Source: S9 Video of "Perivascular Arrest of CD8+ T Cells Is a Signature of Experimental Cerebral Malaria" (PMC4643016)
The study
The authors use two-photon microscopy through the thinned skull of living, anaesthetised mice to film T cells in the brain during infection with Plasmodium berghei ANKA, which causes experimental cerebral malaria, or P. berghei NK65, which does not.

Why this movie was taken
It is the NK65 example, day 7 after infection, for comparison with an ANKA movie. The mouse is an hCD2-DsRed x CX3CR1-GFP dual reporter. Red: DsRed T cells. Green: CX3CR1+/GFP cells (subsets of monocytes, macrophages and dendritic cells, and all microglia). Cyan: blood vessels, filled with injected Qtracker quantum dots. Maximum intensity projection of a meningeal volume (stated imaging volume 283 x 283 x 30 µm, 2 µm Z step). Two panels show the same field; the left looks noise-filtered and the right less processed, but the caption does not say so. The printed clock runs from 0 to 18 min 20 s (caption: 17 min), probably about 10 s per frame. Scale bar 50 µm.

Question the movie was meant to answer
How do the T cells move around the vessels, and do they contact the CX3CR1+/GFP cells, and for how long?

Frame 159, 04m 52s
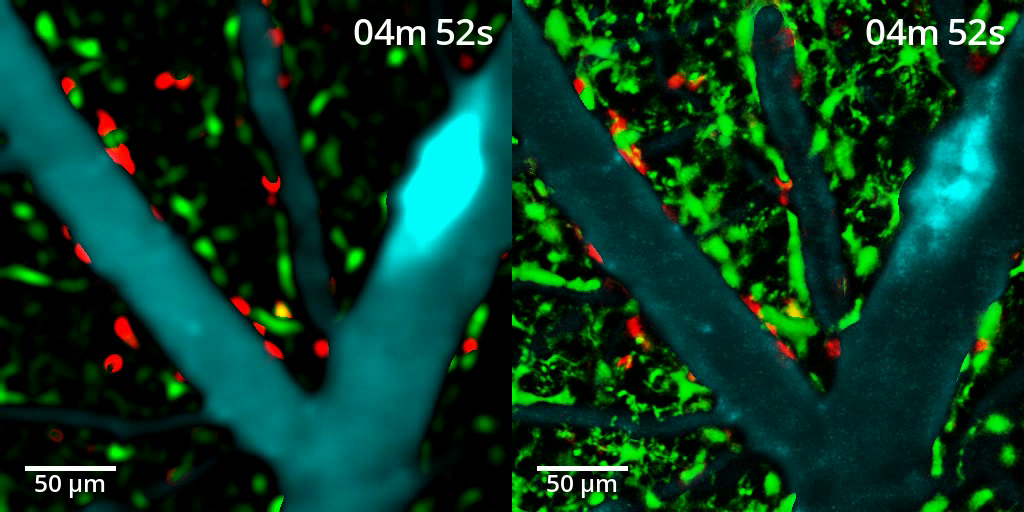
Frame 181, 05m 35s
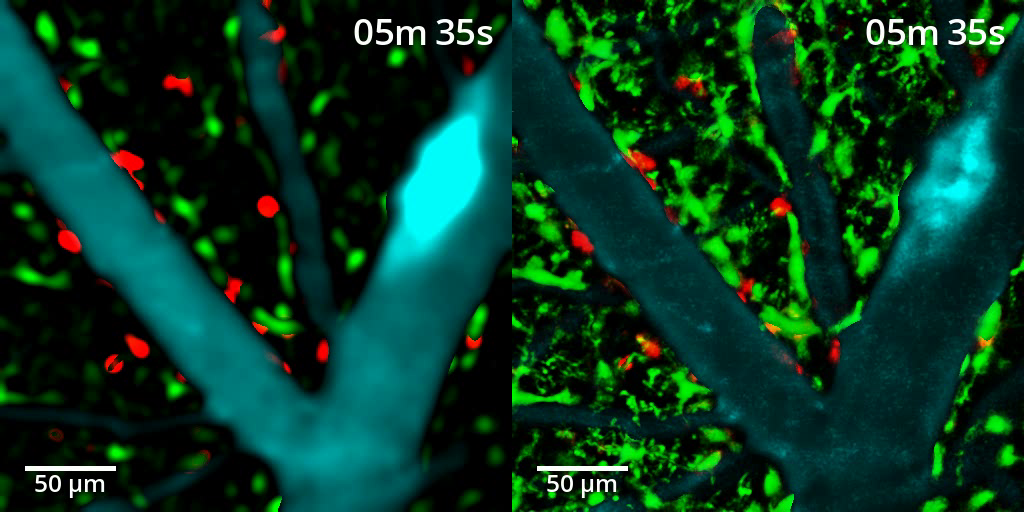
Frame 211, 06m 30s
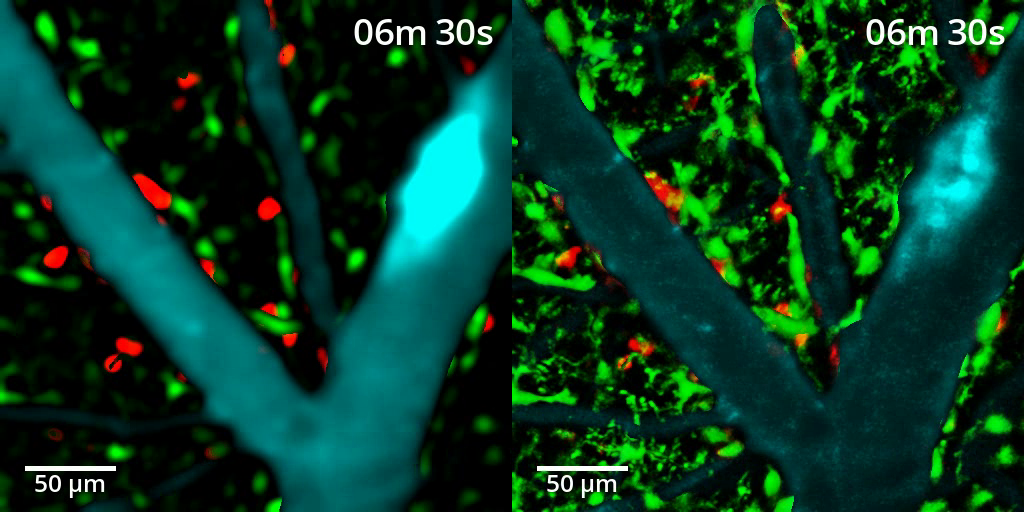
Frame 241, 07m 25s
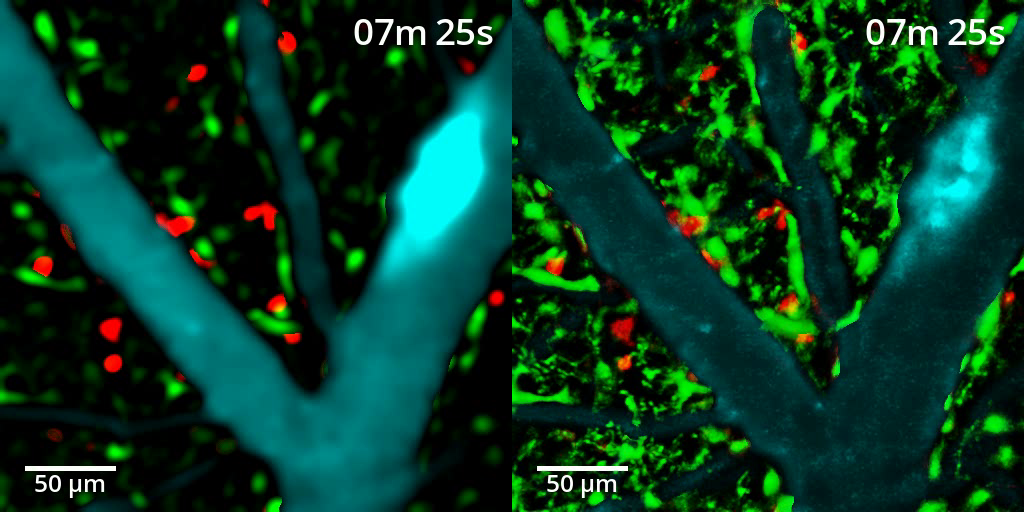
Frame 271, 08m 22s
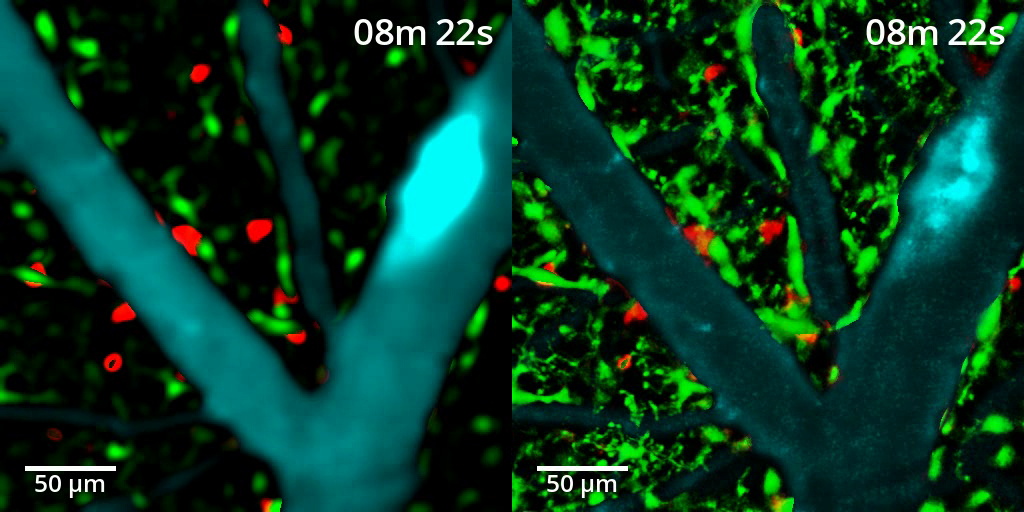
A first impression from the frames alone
One T cell seems to make a complete out-and-back excursion from the vessel border, about 10 min long. Seen: a DsRed cell fills out at the outer border around 04m 38s and crawls into tissue (05m 35s-06m 30s). It lies across the elongated GFP cell around 08m 22s, passes to its far side by 08m 50s, turns by 09m 32s and crawls back. It crosses a faint GFP body around 12m 05s-12m 32s and shrinks to a sliver on the same vessel at about 13m 56s-15m 06s, roughly 50 µm nearer the fork than where it appeared. The notes describe these as separate events. Inference: a loop from the perivascular border to a myeloid cell and back would be a foraging excursion, meaning T cells use the vessel as a base and are not simply entering the tissue. This could help explain a border population that turns over but persists.

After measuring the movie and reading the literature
T cell leaves vessel edge and wanders back
In a malaria-infected mouse brain surface, one T cell left the edge of a large vessel, brushed past a GFP+ myeloid cell and came back to the edge 54 µm from where it started about 10 minutes later, a real loop on a flat projection but without evidence that the vessel serves as a home base.

What could not be tested comes first. The claim of a vessel-based foraging loop needs 3D tracks, and only projections exist here. It also needs many departures, and S9 gives ten by a tracker that split both known loops. The drift test that could be run came out against homing.

What is seen is one cell. A red sliver appears at the outer edge of the left branch at about 04m 38s, rounds up, moves to the elongated GFP cell, passes across it in projection, turns, lingers about 30 µm out and comes back to the same edge. The feared identity swap is contradicted: red shrinks on one side of the GFP body as it grows on the other in consecutive volumes, with no other red cell close. The slow cell's mobile neighbour is a different cell, which makes its own shorter loop and disappears under the edge first. Cell A covered 132 µm in 10.4 min, reached 40 µm from the edge and ended 54 µm from its start.

Two limits apply. Red is cut straight at the vessel outline, while S6 and S7 show T cells across it, so appearing at the border probably means coming from over or under the vessel. Red also fades while the cell is still 23 µm out, so the return may be at another depth.

The motion is typical of NK65 cells in Fig 4F, and the 2.5 min contact fits Fig 5D. Four of ten S9 departures return, counting A and B by eye and two unchecked tracker returns; a random walk from the measured steps gives 42%. Mean drift away from the vessel edge is zero or outward.

Some results go against plain wandering. A loop this deep is rare in the model, 0.7-3.7% of leavers. One of four deep departures returned, against 2-8% expected, though the case was chosen because it was striking. The outward drift is not what an unbiased walk gives, and S7 shows 0 of 8 returns. Guidance or confinement remains possible.

S6 has one eye-checked 20 µm loop; none was found in S7 or in the two ANKA movies, where cells seldom leave.

The paper plots motility and contacts, not loops. Scanning of vessel surface, pia and phagocytes is known from EAE. I judge this a real but ordinary case of known motility; the mechanism is untested.

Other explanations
1) Vessel-based foraging (home base), about 7%. For: deep loop A is rare under the simple walk; two eye-checked loops in one small area and one in S6; a myeloid contact precedes the turn. Against: no inward drift, 6 of 10 S9 leavers and 8 of 8 in S7 not seen to return, return 54 µm from the start, about 2 min of lingering after the GFP contact before heading in. 2) Guidance or confinement by pial fibres or a shallow space, about 15%: would explain the rare deep loop; untestable without depth or a fibre channel. 3) Identity swap, about 3%: contradicted by the consecutive-volume overlap. Cutting across these: (a) return only in projection, at a different depth, perhaps 30-40%, supported by fading before the edge. (b) Crossing of the vessel wall at the border cannot be read from this film: red is cut straight at the vessel outline, whereas T cells are seen lying across the outline in S6 and S7, so appearing and shrinking most likely mean passing over or under the vessel (inference).

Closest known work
Nearest: PMC4643016 (source, opened in passages): the same cells, with population motility and contact times; individual loops are not singled out. PMC5116921 (opened in passages, EAE review): after extravasation T cells scan the abluminal vessel surface and pia and meet phagocytes; same scanning and contacts, but a different disease and no return loop in the passages read. PMC4400075 (opened in passages, trypanosome infection): motile T cells at 11.6 µm/min with no evident preference for vessels; similar speed, but in dura and another parasite. PMC5131904 (opened in passages, ECM): luminal and perivascular CD8 T cells; no loops in the passages read. PMC10151683 (opened, one passage, EAE): describes how random-direction displacement was treated; nothing on loops found by the words searched. What is left as new: a described single-cell leave-and-return path in NK65 infection, n = 1 deep loop plus 2 shallower ones, with no new mechanism.

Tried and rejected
Could not be run: 3D tracking (only projections supplied). The first automatic tracker split A at the GFP crossing and failed its positive control; the second, with gap closing, still split A and merged B into the stationary cell, so all return counts are rough. Tested and rejected: field drift as the cause, identity swap, inward homing drift. Left-panel red is saturated for most of the track, so depth could not be judged from it. The random walk assumes a straight edge, unlimited flat tissue and 2D steps, and its steps come from the same imperfect tracks, which include S9 itself. Two tracker returns in S9 and two in S6 were not checked by eye.

